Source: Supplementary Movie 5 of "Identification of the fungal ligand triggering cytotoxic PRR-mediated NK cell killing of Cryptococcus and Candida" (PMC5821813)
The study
The authors ask which component of the fungal cell wall is recognised by the NK cell receptor NKp30, and how NK cells respond to it. They use the human NK cell line YT and polystyrene beads coated with β-1,3-glucan, a fungal cell wall sugar polymer, as a stand-in for a fungus.

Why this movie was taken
It tests the part played by Src family kinase signalling. YT cells carrying MAP4-GFP (microtubule-associated protein, green) were loaded with Lysotracker Red, which marks the granules (red to orange), treated with 50 nM dasatinib (a Src family kinase inhibitor) for 30 min, then given β-1,3-glucan beads. Fluorescence is overlaid on a transmitted-light image; one cell and one small round bead are in view, in a small panel on a black background. Frames are 15 s apart; the stated length is 1 h 6 min (252 frames at this interval would be about 63 min). Scale bar 30 µm. Companion movies show other treatments.

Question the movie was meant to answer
How are the granules distributed in a dasatinib-treated cell relative to the glucan bead, and does this change over time?

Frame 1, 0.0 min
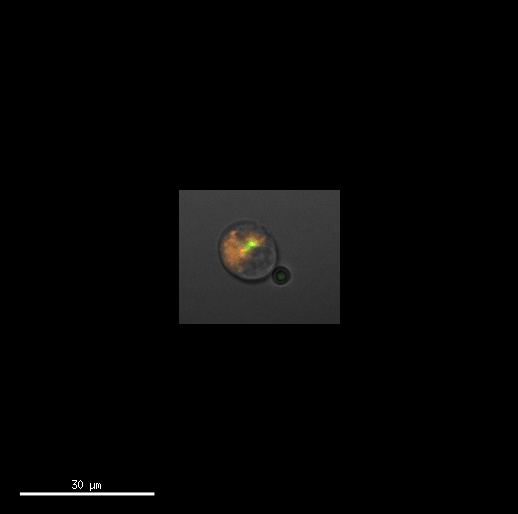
This YT cell touches its target with its granules on the wrong side for killing: the Lysotracker-loaded granules fill the half of the cytoplasm away from the glucan bead, and a rounded region free of both markers, probably the nucleus, lies between them and the contact. MAP4-GFP binds along microtubules, and its brightest focus, at the edge of that region among the granules, probably marks the microtubule-organising centre (MTOC). The granules spread widely through the cytoplasm rather than packing tightly around it, although some overlap it. The faint signal in the bead is probably autofluorescence or bleed-through, not microtubules.

In NK cells generally, engaged activating receptors signal through Src family kinases, which phosphorylate the ITAMs of their adaptors (CD3ζ for NKp30). Dynein then draws lytic granules along microtubules to the MTOC, and the MTOC moves to the synapse, so perforin and granzymes are released at the target. Src family signalling can drive granule convergence even before the MTOC polarises.

Dasatinib should block this at its start, so the test is whether contact alone can gather the granules and bring them to the bead. One frame shows only an unpolarised starting arrangement, which could equally be that of an untreated cell just after contact.

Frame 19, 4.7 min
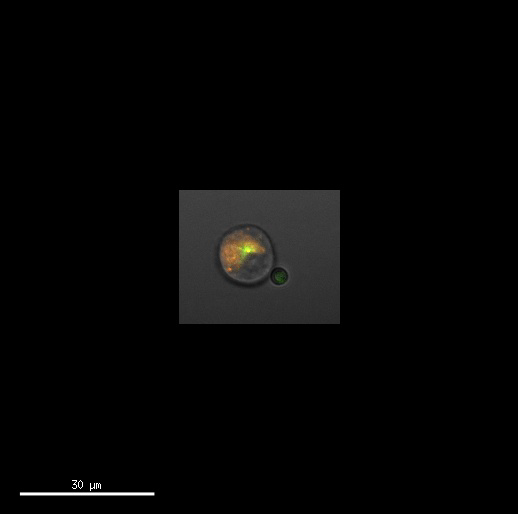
The granules keep moving but do not gather toward the bead. Individual Lysotracker-bright spots change places between frames, so motor transport along microtubules probably still works under dasatinib, although diffusion and granules passing through the focal plane also contribute. The population as a whole stays in the half of the cell away from the contact and extends to the far cortex. Its mean distance from the MTOC falls from about 3.4 to 2.9 µm, mostly in the first two minutes, and then stays there, so any inward pull is slight. The MAP4-GFP focus, now with short labelled arms radiating from it, supports the earlier MTOC reading, and it remains on the far side of the probable nucleus.

One small spot lies at the cortex beside the bead from about 2.1 to 4.2 min and is gone by 4.7 min. It is probably a stray granule that moved away or left focus; nothing here shows secretion.

The cell rounds up slightly while keeping its bead contact, without spreading around it. This fits a block upstream of polarisation, but five minutes is too early to rule out a slow response.

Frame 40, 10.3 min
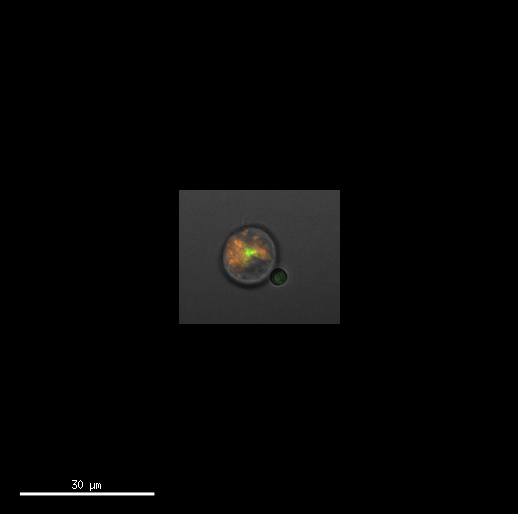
The granules separate into discrete clumps spread through the cytoplasm instead of converging on the MTOC. By 7.4 min the hazy Lysotracker signal has broken up into distinct bright groups, several near the cortex, and fewer granules overlap the MAP4-GFP focus than at 4.7 min. Local clustering is probable, but a small focus shift could also sharpen the clumps and reduce the overlap.

One arm of granules runs from the MTOC along the edge of the probable nucleus to the cortex on the bead-facing flank. It stops short of the contact, so it is weak evidence for polarisation. Tiny spots sit at the cortex near the bead from 8.9 to 9.5 min, the nearest about 1.5 µm from its surface, and are gone by 10.3 min, like the earlier stray one.

The contact is not firm: the cell body backs off by about 1 µm at 8–9 min while the bead stays put, then presses back by 10.3 min.

The MTOC stays near the cell centre, with the nucleus between it and the bead. In other NK cells convergence is rapid after activation (PMC9088006), but responses to glucan beads may be slower, so continued scatter at ten minutes is only consistent with blocked signalling.

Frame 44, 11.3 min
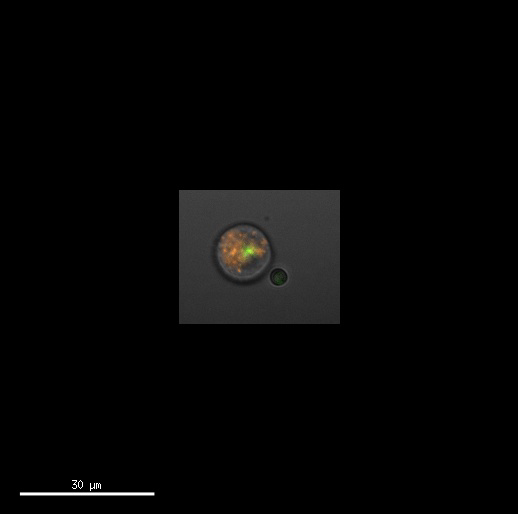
The cell backs away from the glucan bead again. Between 10.3 and 11.3 min the cell body moves steadily away while the bead stays put, leaving a gap of about 1.5 µm in this focal plane, much as it briefly did at 8–9 min. A thin membrane tether too faint to see could still join them. Src family kinases are needed for NK cells to form conjugates with Cryptococcus (PMC5225108), so their inhibition could leave the grip on glucan weak. The bead probably carries no ligand for the usual integrin, LFA-1, so loss of integrin adhesion is a less likely cause. Passive drift in the medium could also move such a round cell, and one cell cannot separate these.

The granules remain scattered, mostly on the side away from the bead. The clumps noted at 10.3 min have given way to haze and small spots, so that clustering was not lasting. The MTOC now sits off-centre toward the bead-facing flank, but it has come no closer to the bead: the cell body has shifted around it, possibly with some rotation, so this is not evidence of polarisation.

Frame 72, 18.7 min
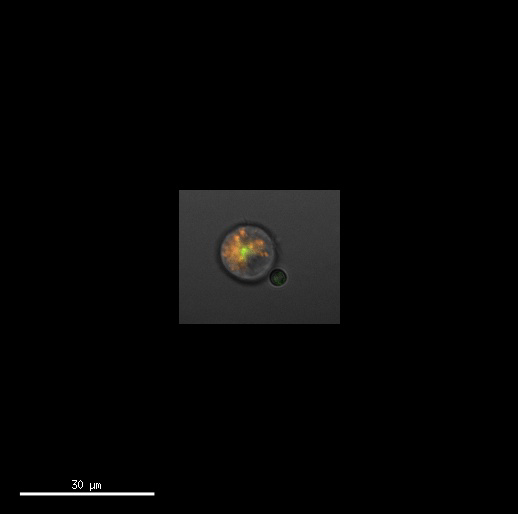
The cell comes back to the glucan bead but still does not polarise toward it. The gap widens further to a maximum near 15.5 min, narrows by about 17.4 min and mostly closes by 18.7 min as the cell body shifts toward the bead. A separation that reverses like this could reflect a fine tether or passive drift as well as a weak grip.

The MTOC moves the other way. Its MAP4-GFP focus shifts from the bead-facing flank to just beyond the cell centre, ending about 0.7 µm farther from the bead, with the probable nucleus still between them. Renewed contact has therefore not drawn it in.

The granules cycle between haze and clumps, some reaching the cortex. A tiny spot lies at the bead-facing cortex at 13.1 min and is soon gone, another stray visit. More granules overlap the MTOC late on, but many stay peripheral, so convergence is at most partial. The arm along the nucleus persists without reaching the contact.

Faint projections appear at the cortex away from the bead and on the flank, probably filopodia or small ruffles, suggesting that dasatinib has not frozen the surface.

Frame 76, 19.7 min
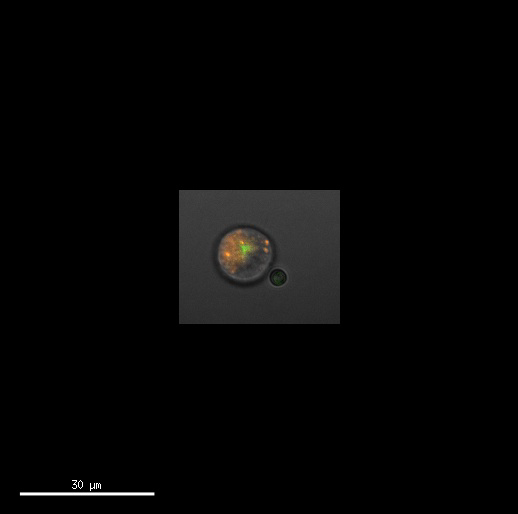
The granules break up and spread further instead of converging. The arm that ran from the MTOC along the nucleus loses its continuity, leaving two bright Lysotracker clumps at the cortex on the bead-facing flank, with mostly clear cytoplasm behind them. They lie several micrometres from the contact, no closer than the arm's tip before. Other granules remain on the far side, so this is scatter rather than delivery. Outward kinesin transport could produce it, but so could granules leaving the focal plane.

The MTOC shifts sideways within the cell without getting closer to the bead. Because the cell body also slides slightly around the bead while staying close to it, some of this shift could be rolling of the cell.

A thin projection about 2.5 µm long, probably a filopodium, appears on the same flank at 18.9 min, swings toward the bead, and is no longer visible by 19.7 min. This supports continued actin activity under dasatinib, without evidence of stable adhesion.

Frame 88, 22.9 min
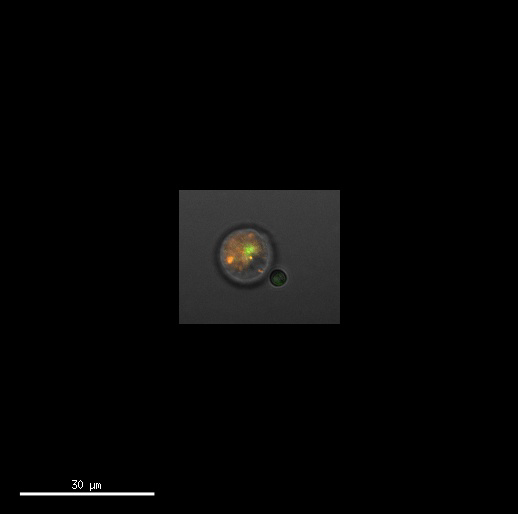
A few granules reach the bead-facing cortex, but the population does not follow. A Lysotracker-bright group appears there at about 20.5 min and comes to roughly 1.5 µm from the bead by 21.6 min, is absent by 21.8 min, and a short streak appears at 22.9 min, roughly 2 µm from the bead. These look like brief excursions, probably undirected microtubule transport or granules passing through focus, and nothing shows secretion. The most conspicuous clump at the end lies on the far side, away from the bead.

The MTOC drifts about 1 µm closer to the bead, unsteadily. This roughly reverses its earlier retreat and leaves the probable nucleus in between, so wandering or cell rolling explains it as well as weak polarisation. A few granules overlap or sit beside the MTOC while most stay scattered, so convergence remains partial.

The arm's breakup at 19.7 min was not lasting: granules extended from the MTOC toward that flank again by 20.2 min. A clear bulge on this flank at 22.9 min, probably a bleb or ruffle, shows that the cortex remains active.

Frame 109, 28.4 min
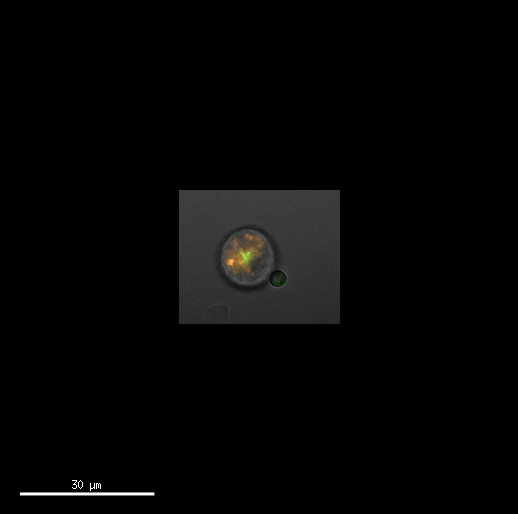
The MTOC moves to the cell centre instead of toward the bead. The MAP4-GFP focus leaves the bead-facing flank, but its distance from the bead hardly changes, so the approach noted at 22.9 min did not continue. Cell rolling or ordinary centring by microtubule forces could explain the move. By 28.4 min the focus looks star-shaped, with short arms, so the microtubule array still appears to be organised.

The granules do not converge tightly on it. One bright Lysotracker clump stays near the cortex opposite the bead throughout, making it the most persistent cluster so far, while the rest spread into patches extending outward from the MTOC, probably along microtubules. The streak near the bead has gone by 23.7 min; another spot appears there at 24.7 min and is gone by 25.8 min, again a brief excursion.

A thin projection, probably a filopodium, waves from a side flank at about 26.3–27.1 min, but the cell stays close to the bead without spreading around it. Nearly half an hour without polarisation fits blocked Src family signalling, though it is only about the time the companion isotype-antibody cell takes to bring its granules to a glucan bead, so a slow response is not yet excluded.

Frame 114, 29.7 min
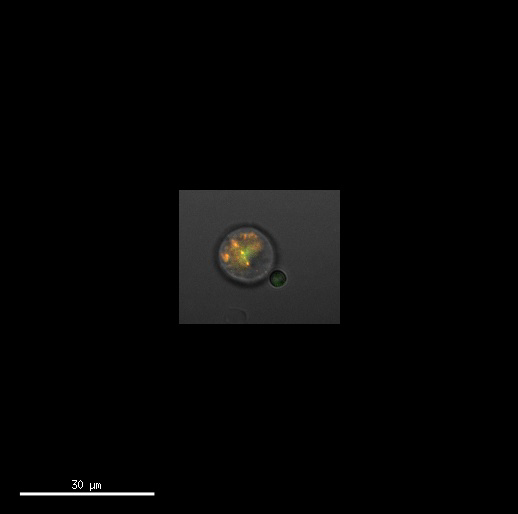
The granules form compact clusters at several sites, and one briefly visits the bead side without drawing the others after it. A Lysotracker-bright spot appears beyond the probable nucleus at 29.2 min and lies brighter and slightly closer to the bead at 29.5 min, about 2 µm from its surface. By 29.7 min only faint specks remain. It is probably another undirected excursion or a granule passing through focus, and its disappearance is not evidence of secretion.

The clump near the far cortex persists, and a second forms beside it from 28.7 min, so the main bright clusters remain away from the contact. At 29.7 min two small bright spots sit beside the MTOC and at the nuclear edge. This could be limited dynein-driven gathering, but many granules stay peripheral.

The MTOC gets no closer to the bead. Its MAP4-GFP focus becomes dimmer and more diffuse as granules sharpen, which suggests a focus shift or slight cell rolling rather than microtubule loss. The cell becomes rounder without spreading around the bead, so there is still no sign of a maturing synapse.

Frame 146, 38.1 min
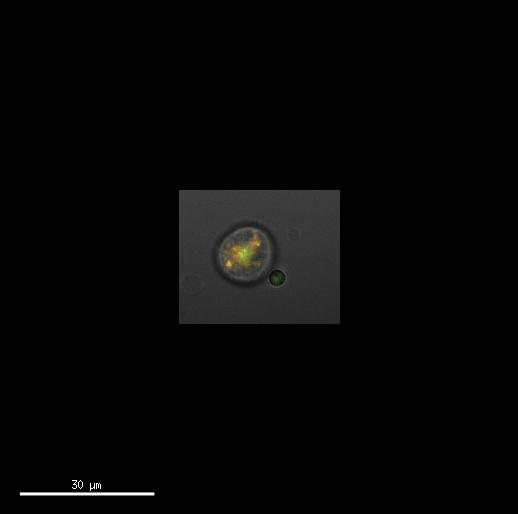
The granules now flank the probable nucleus on both sides, but the population still does not polarise toward the bead. Small Lysotracker-labelled groups sit on the bead-facing side around 30.5–31 min and again from 35.2 to 38.1 min, at their closest about 2.5 µm from the bead. The bead-facing half's share of the signal rises from about a quarter to a third, so these granules remain a minority. A larger arm runs from the MTOC to the cortex on a side flank, and a bright clump lies near the far cortex.

Granule haze gathers around the MTOC at 32.6 and 33.9 min while clumps stay peripheral, so convergence is again only partial. Transport in both directions along microtubules, without a dominant inward pull, could explain this.

The MAP4-GFP focus is bright again by 31.0 min, supporting a focus shift or rolling rather than microtubule loss at 29.7 min. It stays central, no closer to the bead.

The surface is active. At 35.8–36.5 min a projection several micrometres long extends from the flank next to the bead and draws the cell surface into a point, but it passes the bead instead of wrapping it and is gone by about 37 min. A fine projection opposite the bead appears by 38.1 min.

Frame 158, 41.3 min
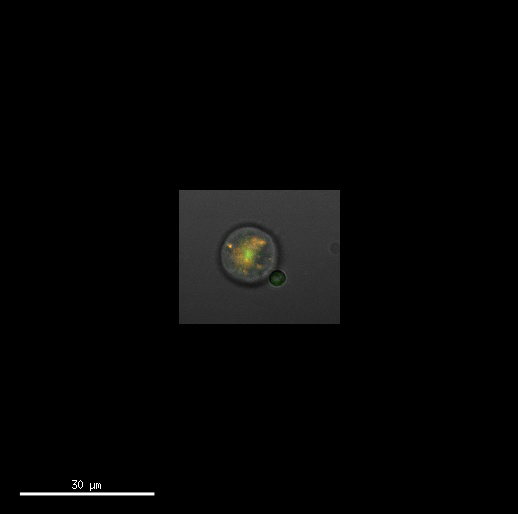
The granules loosen and partly regather around the MTOC while the cell settles back against the bead, but they do not polarise toward it. The large clump near the far cortex splits into two by 39.2 min and disperses by 40.2 min, so it was long-lasting but not fixed. By 41.3 min most Lysotracker signal forms a haze beside the MTOC, continuous with the side arm, and one bright spot remains at the far cortex. The mean granule distance from the MTOC ends where it began, near 2.5 µm, after a rise to 2.8 µm, so there is movement in both directions rather than net convergence.

A few granules stay on the bead-facing side throughout, changing number and position but stopping 2–3 µm short of the bead. They do not grow into a delivered cluster.

The MTOC comes nearly 1 µm closer to the bead, but the cell body shifts the same way as the gap between them closes. Within the cell the MTOC stays central, with the probable nucleus still between it and the bead. Renewed contact has again not drawn it to the cortex, which fits blocked Src family signalling.

Fine projections wave from the surface away from the bead at about 39–40 min, so surface activity is not directed at the target.

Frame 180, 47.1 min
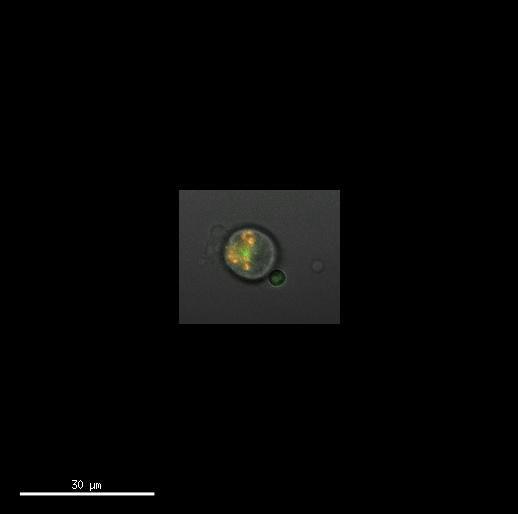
The cell presses closer to the bead than at any earlier time, yet its granules and MTOC are left behind. From about 45 min the cell body shortens: its far margin draws in by 1–2 µm while its front comes up against the bead, the two centres closing to about 7.5 µm. The MTOC stays 8.5–9 µm from the bead, so by about 46 min it lies more than 1 µm behind the cell centre, with the probable nucleus filling the side next to the bead. Close contact is thus not enough to pull the MTOC in, which fits blocked Src family signalling.

The share of Lysotracker signal in the bead-facing half falls from about 40% to under 20%. The small bead-side group dwindles to a faint spot by 44.2 min and has gone by 45.2 min. By 47.1 min bright clumps lie at the side cortex, near the far cortex and at the nuclear edge. Much of this shift comes from the cell body moving around its contents; microtubule transport and cell rotation could add to it.

From about 44 min, thin membrane extensions lacking obvious marker signal grow from the surface opposite the bead, reaching several micrometres. These are probably ruffles or blebs. The cell surface can therefore still remodel under dasatinib, but its largest protrusions form away from the target rather than around it.

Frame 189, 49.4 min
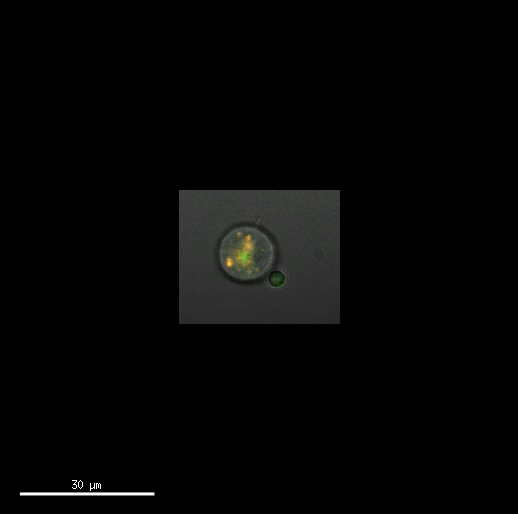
The cell takes back its protrusions, rounds up and loses its close contact, still without polarising toward the bead. The extensions opposite the bead fade by 47.9 min and are gone by 48.4 min, while that side of the body bulges, leaving a granule-poor margin, then becomes nearly circular by 48.9 min. This probably reflects membrane and cytoplasm being reabsorbed by a contractile cortex, favouring blebs over ruffles, although loss of focus could help hide the extensions. As the far side refills, the cell centre moves back and a gap of nearly 1 µm reopens. The bead jolts by about 0.6 µm at 48.9 min and largely returns, so it is only loosely held. A thin projection, probably a filopodium, appears on a side flank at 49.4 min.

The granules keep redistributing. A Lysotracker-bright clump moves from the far tip toward the MTOC by 48.9 min, but one lies near the far cortex again at 49.4 min. The side clump thins into a strand, and haze gathers around the MTOC, so some inward transport is probable but not sustained. A few faint granules return toward the bead, stopping about 3 µm short. The MTOC gets no closer to the bead but becomes central again as the body re-expands, consistent with blocked Src family signalling.

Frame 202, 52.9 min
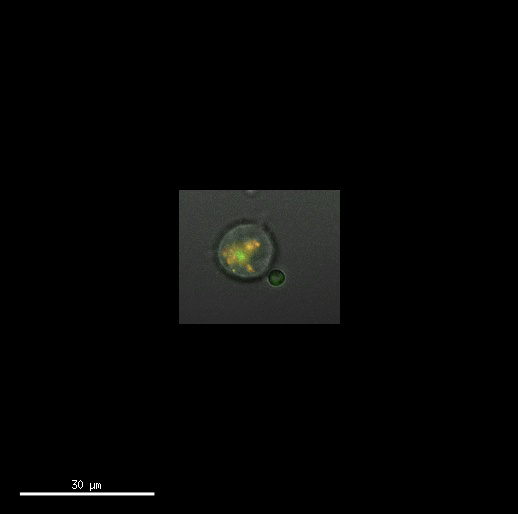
The granules draw in from part of the cortex and regroup around the MTOC, but the cluster does not move to the bead. Until 51.0 min Lysotracker-bright spots lie near the cortex on the flank away from the contact. By 52.3 min that margin is empty and most signal sits close to the MAP4-GFP focus, as granule-rich arms. The mean granule distance from the MTOC dips to about 2.3 µm near 52.1 min, the tightest gathering so far, and is back to 2.5 µm by 52.9 min. Dynein-driven gathering is probable, though a focus shift or cell rolling could contribute. It is still partial, because granules also remain near the opposite cortex.

A small bead-side group is present from 50.5 min, comes to about 1.6 µm from the bead at 51.3 min, then falls back to about 3.5 µm as an arm beside the probable nucleus. Another arm lies across the nucleus from it.

The MTOC ends more than 0.5 µm farther from the bead. Gathering and polarisation are therefore uncoupled here, which fits blocked Src family signalling. The surface stays active, with a projection on the side flank and no spreading around the bead.

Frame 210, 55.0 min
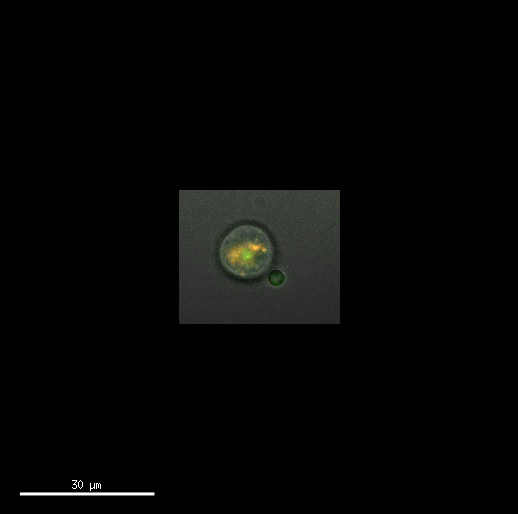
The granules and MTOC shift together about 1 µm toward the bead side, but this is probably not polarisation. The MAP4-GFP focus approaches gradually, with a wobble at 53.6 min, and ends slightly to the bead side of the cell centre. The probable nucleus shifts the same way while the cell outline stays almost in place. Rolling of the cell contents or ordinary MTOC centring therefore explains the move at least as well as a pull toward the contact, especially as it only reverses the retreat noted at 52.9 min.

The Lysotracker-labelled granules remain divided, now about equally between the bead-facing and far halves. The bead-side group moves out to the cortex, about 3 µm short of the bead, persists until 54.2 min and is gone by 54.7 min. The arm across the nucleus brightens and extends to the side cortex, its tip still about 5 µm from the bead. The remaining granules become a haze on the far side of the MTOC.

The projection on the side flank is gone by 54.2 min and the cell rounds up without spreading around its target, still consistent with blocked Src family signalling.

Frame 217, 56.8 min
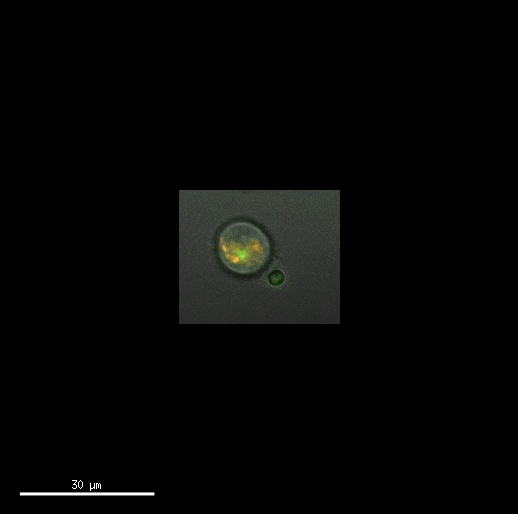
The cell draws back from the glucan bead again, and its MTOC goes with it. Between 55.7 and 56.8 min the cell body moves away, unsteadily, widening the gap by nearly 1 µm. At 56.8 min faint strands stand out from the cortex facing the gap. They look more like short new projections than a taut tether, since at least one points past the bead without visibly joining it. The MAP4-GFP focus ends nearly 1 µm farther from the bead, reversing most of its approach by 55.0 min, but keeps nearly the same place within the cell, so it is carried with the body rather than repositioned.

The granules disperse. The side arm stays bright until 56.3 min, then loosens into a patch, while the haze beyond the MTOC breaks into Lysotracker-bright clumps, some at the cortex away from the bead. A spot visits the bead side at 56.0 min, about 2.5 µm short of the bead, and is gone by 56.3 min. By 56.8 min about 60% of the signal lies in the bead-facing half, the highest share so far, partly as faint signal over the probable nuclear region. Rolling or a focus shift explains this better than polarisation, since it comes as the gap widens and no cluster reaches the bead-facing cortex.

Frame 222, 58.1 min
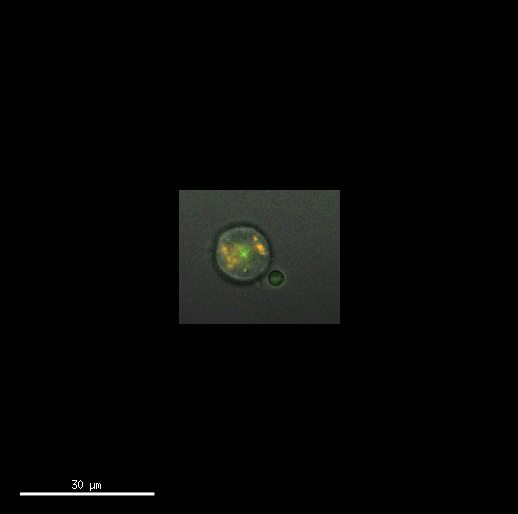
The cell pushes back to the glucan bead, but its MTOC does not move toward the contact. At 57.1 min hazy, marker-poor material extends from the bead-facing cortex into the gap, and by 57.3 min it has become a smooth bulge reaching the bead. This is probably a bleb or ruffle growing from the projections seen at 56.8 min, the clearest surface activity on the bead side so far; drift could help to close the gap. The cell then rounds up with the gap almost 1 µm narrower, without wrapping the bead.

The MAP4-GFP focus stays about equally far from the bead while the body shifts around it, becoming central. Much of the marker-poor region, probably the nucleus, has reappeared on its bead side, supporting rolling or a focus shift at 56.8 min.

The granules scatter rather than converge, their mean distance from the MTOC rising from about 2.6 to 3.1 µm. The side arm condenses into a bright Lysotracker clump at the cortex, separated from the MTOC by clearer cytoplasm and still about 4.5 µm from the bead, while most others remain opposite. One small spot reaches the bead-facing cortex at 57.6 min, then fades to at most a faint speck. Bead-directed protrusion without granule delivery still fits blocked Src family signalling.

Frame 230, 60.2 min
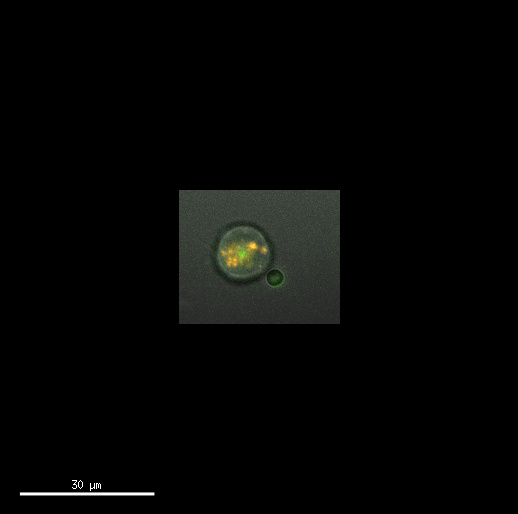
The granules draw partly inward again, without being delivered to the bead. The clump on the side flank splits by about 59.4 min: its brighter part ends roughly 1 µm closer to the MTOC, while a smaller part stays at the cortex, nearly 5 µm from the bead. Dynein-driven transport could explain the inward move. The granules on the opposite side resolve into separate Lysotracker-bright spots, and haze surrounds the MTOC, so convergence remains loose.

A small granule spot appears at the bead-facing cortex at 59.2 min, fades, and is visible again at 60.2 min, about 2 µm from the bead. It may be one granule moving through focus; nothing shows secretion.

The cell body backs off briefly around 58.9 min and returns by 59.4 min. From the same moment the bead, which had held almost still apart from the jolt at 48.9 min, begins to jiggle by 0.3 µm or more between frames. It has probably come loose from the surface beneath it, and the cell does not hold it still. The MTOC stays central and ends no closer to the bead. After an hour, motile granules without lasting polarisation still fit blocked Src family signalling, although one cell cannot prove the cause.

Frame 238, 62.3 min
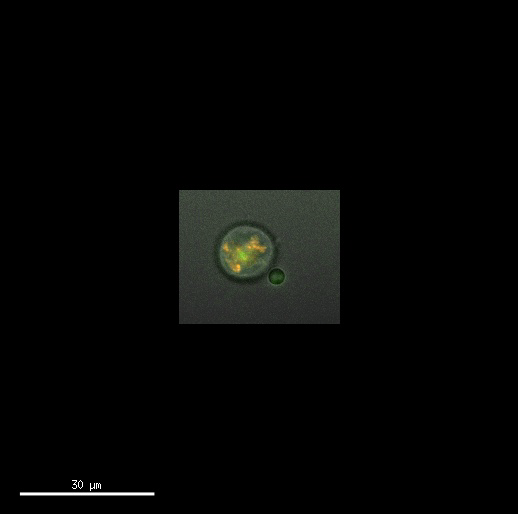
The granules split into clumps around the MTOC instead of closing on it, so the partial inward draw at 60.2 min does not hold. From 61.0 min a Lysotracker-bright clump separates toward the cortex on one flank. The two side-arm clumps merge into an arc by about 61.5 min, then loosen into a branched arm between MTOC and cortex. Another clump lies near the far cortex by 62.3 min. Two-way microtubule transport could produce this, as could slight rolling or a focus shift, since the MAP4-GFP focus becomes more diffuse.

The small bead-side spot stays at the cortex until about 61.5 min, then fades as the others stay behind, without evidence of secretion.

Bead and cell jump apart by roughly 1 µm at 61.0 min: the bead moves about 0.9 µm and the cell body shifts as well, and they are back together by 62.1 min. A bead this mobile is not firmly gripped by the cell, although a slack tether could keep it near. The MTOC ends central, about 9 µm from the bead centre as before. Over the hour, granule motility has persisted without lasting polarisation, consistent with blocked Src family signalling, though an untreated comparison remains essential.

